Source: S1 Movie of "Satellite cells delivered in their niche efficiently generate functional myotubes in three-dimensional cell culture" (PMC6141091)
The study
The authors compare collagen I, Fibrin and PEG-Fibrinogen as 3D scaffolds for mouse and human muscle precursor cells. Collagen and Fibrin gels are cast between two flexible silicone posts, held by a silicone rack, that mimic tendons and create an axis of tension.

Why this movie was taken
It shows the Matrigel condition, used as a positive control to test how the scaffold material affects the cells. Primary satellite cell-derived myoblasts from adult mouse EDL muscle, expanded in vitro, were embedded in Fibrin with 10% Matrigel, kept 4 days in proliferation medium, then 2 days in differentiation medium. A companion movie shows Fibrin without Matrigel. The view is a low-magnification, transmitted-light-like colour image with no fluorescent marker described; the pink is probably culture medium. The vertical strip is presumably the gel, and the large rounded objects at its ends presumably the posts or their ends. First and last frames differ in magnification. No clock, scale bar or frame interval is given; gels are about 8.5 mm long and 1-2 mm in diameter after polymerisation. Many frames are duplicates.

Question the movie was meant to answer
What, if anything, do the cells and gel do at this stage of differentiation, without external stimulation?

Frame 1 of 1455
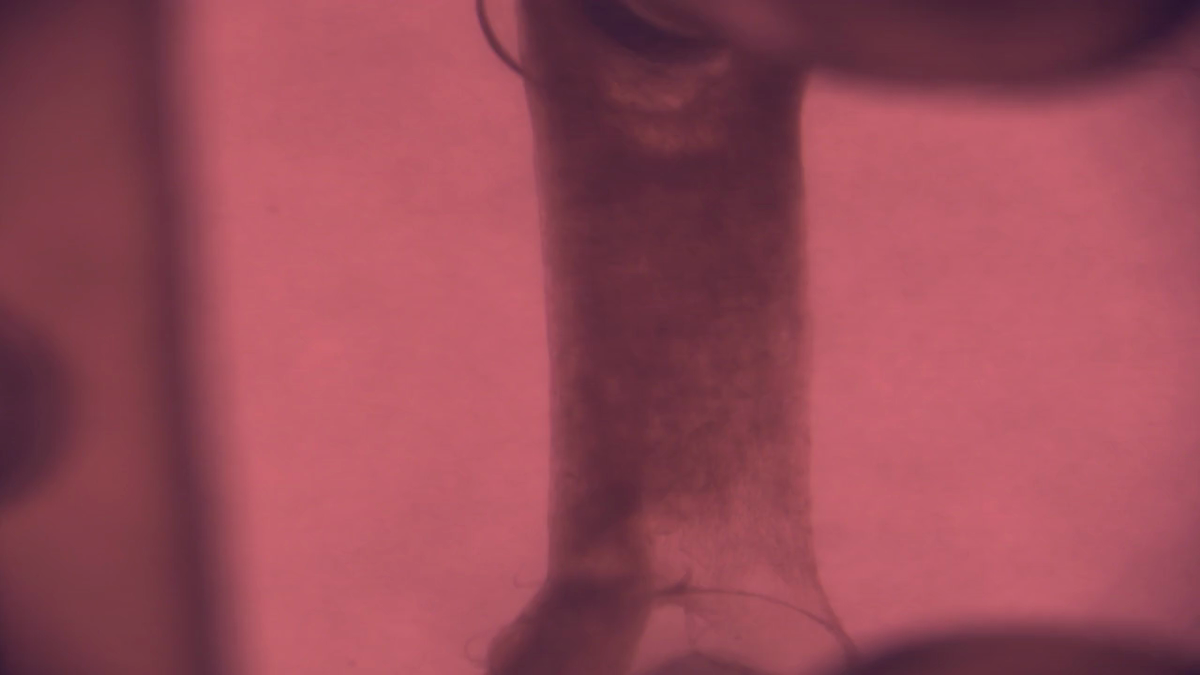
This is a miniature engineered muscle: satellite cell-derived myoblasts in a fibrin gel with 10% Matrigel, held between two flexible silicone posts that stand in for tendons. Myoblasts pull on fibrin through integrins, compact it and, because the posts resist, build tension along the post-to-post axis. That tension tends to align the cells, and after serum is lowered, myoblasts typically leave the cell cycle, fuse into multinucleated myotubes and assemble sarcomeres. Matrigel supplies laminin and collagen IV, components of the basement membrane that normally surrounds muscle fibres, and probably supports this maturation. After two days of differentiation, the open question is whether the cells have coupled excitation to contraction well enough to twitch unprompted and move the gel.

The tissue now spans its anchors as a coherent, smooth-edged, slightly waisted band, consistent with cells having compacted the matrix under tension. Its core blocks much of the light, suggesting dense cells and matrix. Near the lower anchor, the tissue divides into a thick, dense limb and a thin, translucent sheet whose fine streaks run roughly lengthwise, so load is probably shared unevenly there. Individual myotubes and striations cannot be resolved, and a single frame cannot show contraction; movement of the band or its anchors would be the test.

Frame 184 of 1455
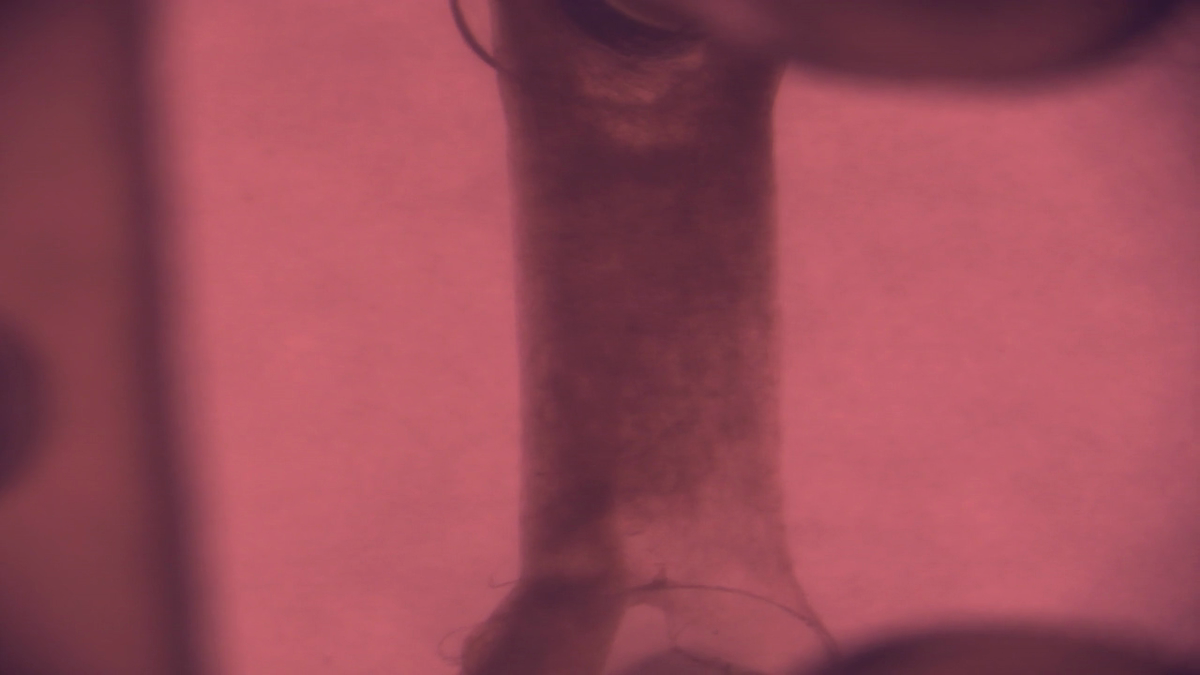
The engineered muscle is already contracting by itself. During the first fifty or so frames, before the dish moves, the upper fold and the lower attachment repeatedly approach each other and separate again, by two to three percent of the tissue between them, while both post bases stay fixed. The ends travel in opposite directions within about three frames, so neither camera movement nor a common sway explains it. Groups of myotubes are probably shortening together and bending both flexible posts inward, with stretched silicone and matrix recoiling as they relax.

This speed rules out slow compaction by unfused cells. It implies membrane depolarisation and calcium release acting on working actomyosin, although none of these is visible. Full cross-striation need not be present: in fly muscle, immature myofibrils without a periodic pattern already twitch spontaneously (PMC5399620).

A large sideways drift follows, carrying tissue, anchors and rack back and forth together. That part is movement of the dish or camera, and small twitches during it are hard to separate.

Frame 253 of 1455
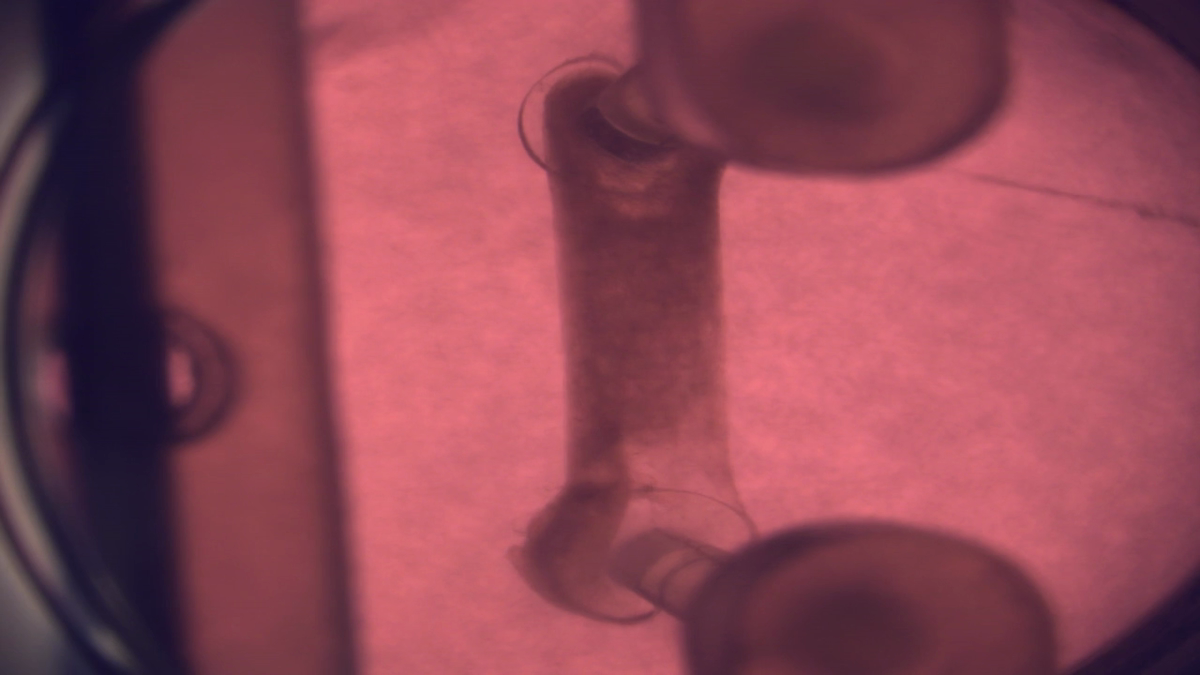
The engineered muscle keeps twitching. While the rack and post bases are still, the upper fold moves in and out along the axis within a few frames and the lower attachment tends to move the opposite way. Myotube contraction against the posts continues to explain this best. The wider view then comes from a drop in magnification: band, posts and rack shrink by about the same proportion, so that change is not shortening.

The wider view shows how force reaches the posts. At both ends the tissue wraps around a narrow shaft projecting from a broad base, and the thin circular outline at the upper end is probably the post's end cap. The thick limb and thin sheet at the lower end look like two unequal arms of one loop around the post. Cells and compacted fibrin are probably concentrated in the thicker arm, which may carry more of the load. Such a loop would transmit myotube force to the silicone without needing cells to adhere to it. How far passive tension has bent the posts cannot be judged without an unloaded view.

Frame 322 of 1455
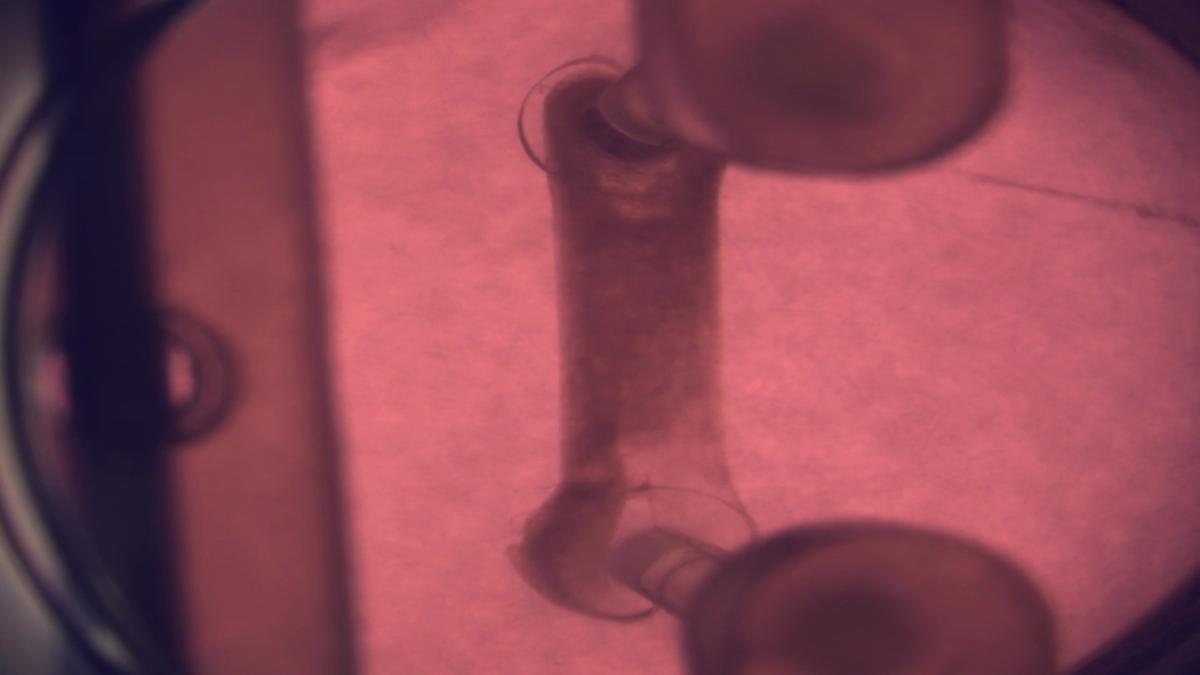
With both anchors in view, the engineered muscle can be seen bending its posts. The upper fold and the lower loop repeatedly draw together and part, changing the distance between them by nearly two percent, while the rack and broad post bases do not move. The ends mirror each other closely, as two springs pulled by one contracting tissue should. The middle of the band also swings from side to side, by up to about three percent of its width.

Myotubes firing in groups would do this: their shortening pulls both shafts inward, and the silicone returns them as calcium is pumped back into the sarcoplasmic reticulum. Reversals come within about three frames, too quickly for creep or traction by unfused cells, and drifting medium would not move the two ends in opposite directions.

The swings probably reflect uneven pull from the lopsided tissue. The length rarely settles at one value, so contractions are probably irregular and partly overlapping. The changing sharpness of the dense-to-translucent boundary may mean that the bending posts carry the tissue slightly in depth.

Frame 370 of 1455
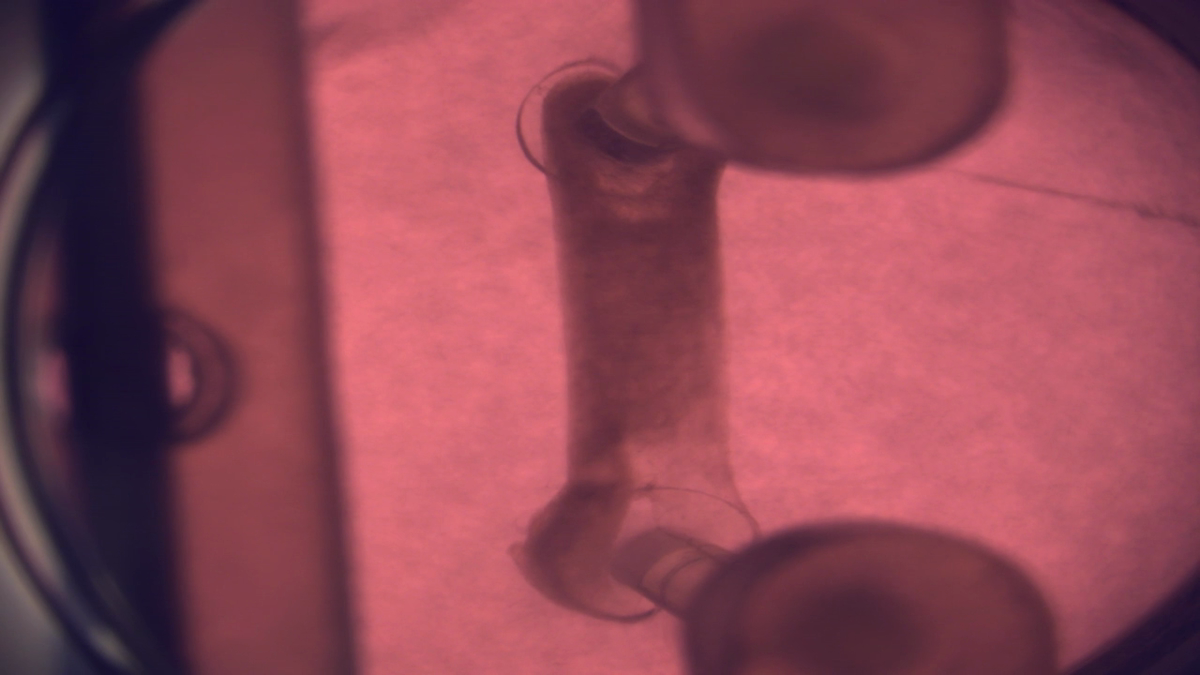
The engineered muscle continues to shorten and lengthen between fixed post bases. The two looped ends keep moving in opposite directions, but the changes are smaller than before, about one percent, and for most of this interval the tissue stays near the shorter end of its earlier range. It therefore seems to relax less completely between contractions.

Twitches that follow one another before full relaxation would sum to a higher average tension, as in an unfused tetanus; different groups of myotubes contracting in turn would look the same. Which applies cannot be told, because single cells are not resolved.

The middle and lower band also swing toward and away from the rack by about three percent of the band's width. This sideways movement is only loosely tied to the changes in length, so it is probably a bending or springing of the tissue set off by uneven contraction, given the dense side and thick arm lie off-centre. Movement of the medium alone would not draw the ends together.

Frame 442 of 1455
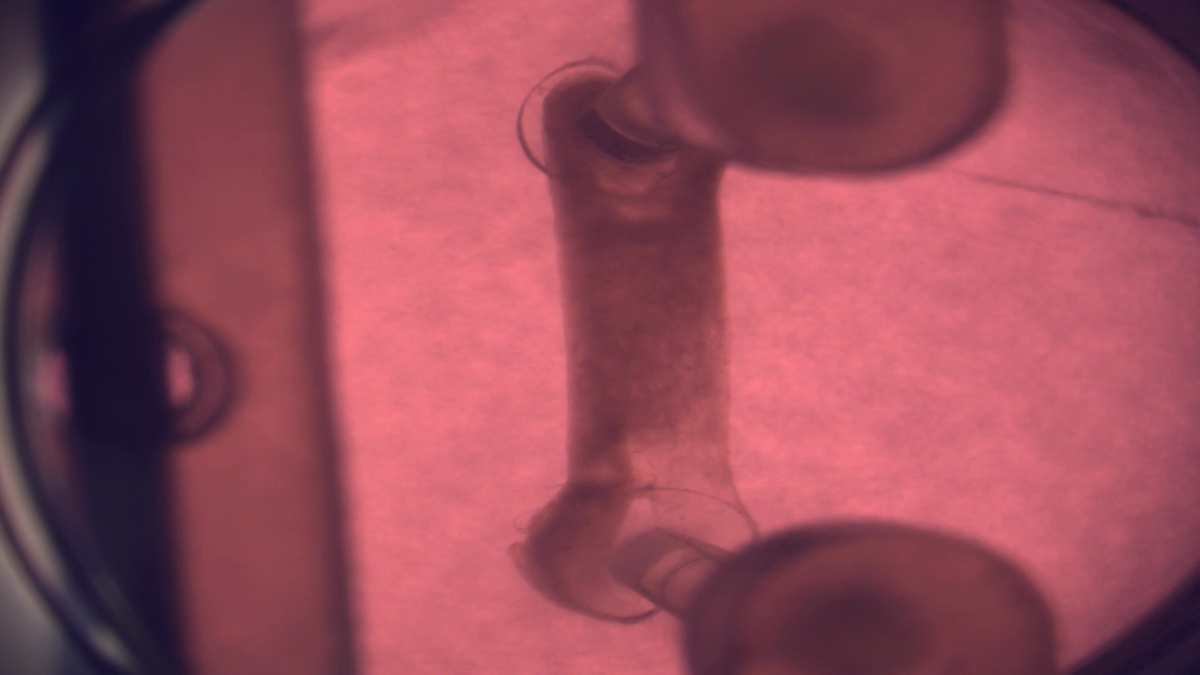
The engineered muscle does not rest here; it goes on contracting. The upper fold and lower loop still draw together and part by up to about one and a half percent of the tissue between them, and the band swings sideways between them, while rack and post bases hold still. Tension from myotubes is therefore still being raised and lowered against the elastic posts.

The size and timing of successive shortenings vary, with no steady beat. That is what independent or partly coupled groups of myotubes would give: skeletal myotubes, unlike cardiac cells, are not generally joined into one electrical network, so their synchrony is looser. Toward the end of the interval, the tissue lengthens a little more between contractions, as if activity were thinning out.

The dense-to-translucent boundary near the thin sheet looks grainier at some moments than others. In this wide view the tissue tends to be sharper when it is long, so part of this probably comes from the band moving in depth as it shortens, not from compression alone.

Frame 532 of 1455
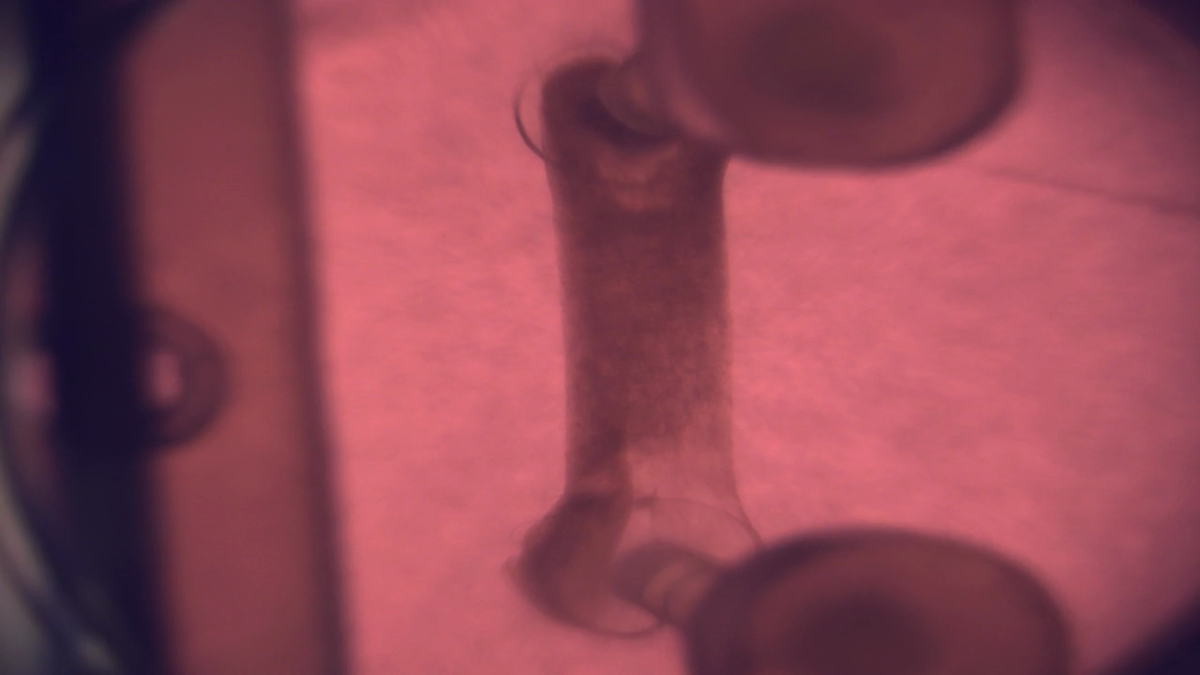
The engineered muscle falls silent after a last few contractions, the clearest change of state so far. Until about frame 466 it still shortens and lengthens by about two percent. It then springs back to its longest state, and the two ends settle outward a little further over about twenty-five frames and stay there. Rack and post bases never move, so this is loss of active tension: the myotubes stop firing, the posts recoil quickly, and the matrix probably relaxes more slowly behind them.

The rest also shows what came before. Through the earlier wide-view frames the tissue sat mostly one to two percent shorter than this, so contractions had been following each other too closely for full relaxation.

Near frame 514 one isolated twitch shortens the tissue by a little over one percent and is gone by the next moment compared. The myotubes can therefore still fire together from rest. The final outward shift and blur are a refocus and slight magnification change, not stretch.

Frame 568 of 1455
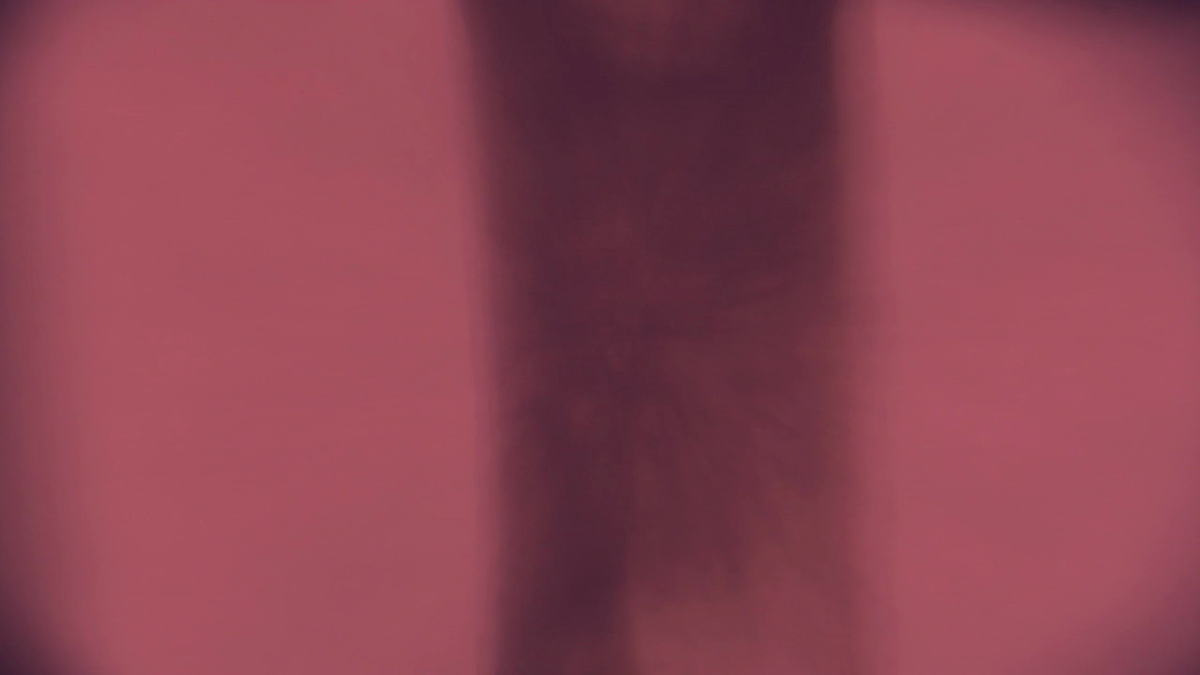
The engineered muscle stays relaxed while the view is magnified in steps. In the stable spells between steps, the upper fold, lower limb and rack all hold their places, so the pause in firing continues. The band's width and the distance between its upper fold and the edge of the lower sheet grow by about the same factor, and the rack moves outward too, so the tissue is neither swelling nor being stretched. A small twitch during the steps themselves would be hidden.

The closer view supports uneven packing of the tissue. Light-blocking material runs down the rack-facing side into the thick arm, while the opposite side thins gradually into the translucent sheet. Cells pulling on fibrin probably compacted it unequally around the lower post, so myotube force may be off-centre, which could explain why the band swung sideways as well as shortening.

The streaks fanning through the band at the end are probably blur from the magnification change and do not show aligned myotubes. With both anchors now almost out of view, further twitching would have to be judged from movement of the tissue itself.

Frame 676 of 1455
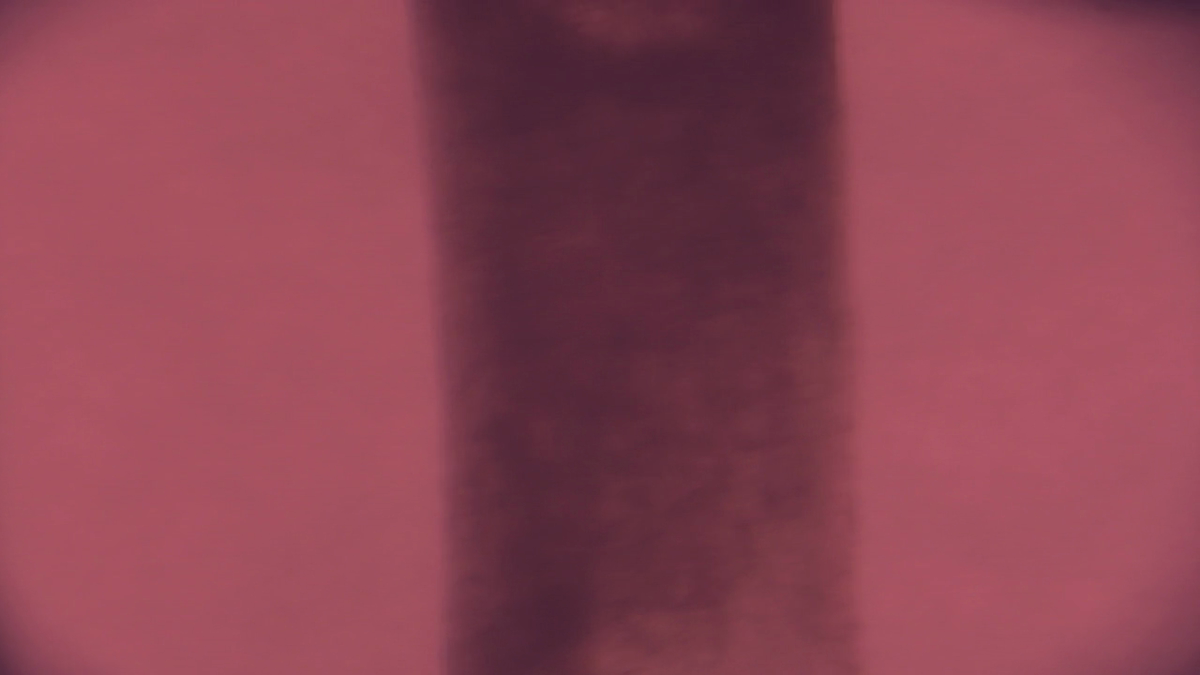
The engineered muscle is mostly at rest but gives isolated twitches. Near frame 628 the band jumps toward the rack side, its internal mottling smears and its upper part moves down the axis, and everything is back at the next moment compared. A smaller, similar jerk comes near frames 649-652. The surrounding background does not move at either time, so these are movements of the tissue. Before, between and after them it lies still, so myotubes are probably firing together briefly and then falling silent again.

Other shifts have a different origin. Near frames 607-622 the band and the background slide sideways and return together, and the jump at the end also carries both, so these are movements of the dish or stage.

Sharper focus shows that the compacted side is not uniform. Dense clumps alternate with thinner patches, which become more frequent toward the translucent sheet, so force probably passes along patchy connections. Aligned myotubes still cannot be identified, but a tissue this thick and light-blocking could hide them.

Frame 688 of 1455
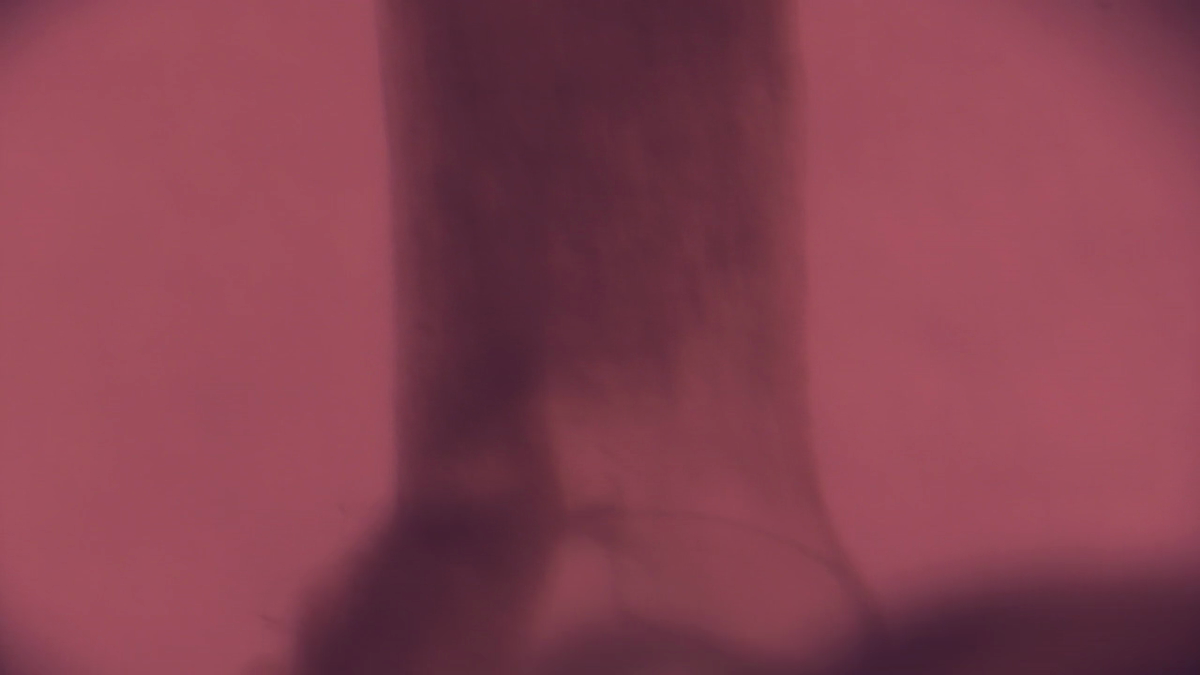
The engineered muscle shows no resolvable contraction as the view is moved down to its lower anchor. The band's edges, its dense-to-translucent boundary and the neighbouring thick limb travel together while the width stays nearly constant, so this is a shift of the field and not a myotube-driven pull. A weak twitch would be hidden by it.

The attachment now shows how tension probably leaves the tissue. The dense rack-facing side continues directly into the thick limb, which splays around the post, while the opposite margin flares outward as a thin, translucent sheet. Cells and compacted fibrin are clearly less evenly distributed here than in the middle of the band, supporting off-centre loading. The thin arched line crossing the sheet could be its own margin or the post's cap.

Lengthwise streaks appear beside the sheet only as the view moves, replacing granular mottling, so blur probably contributes and they do not establish aligned myotubes.

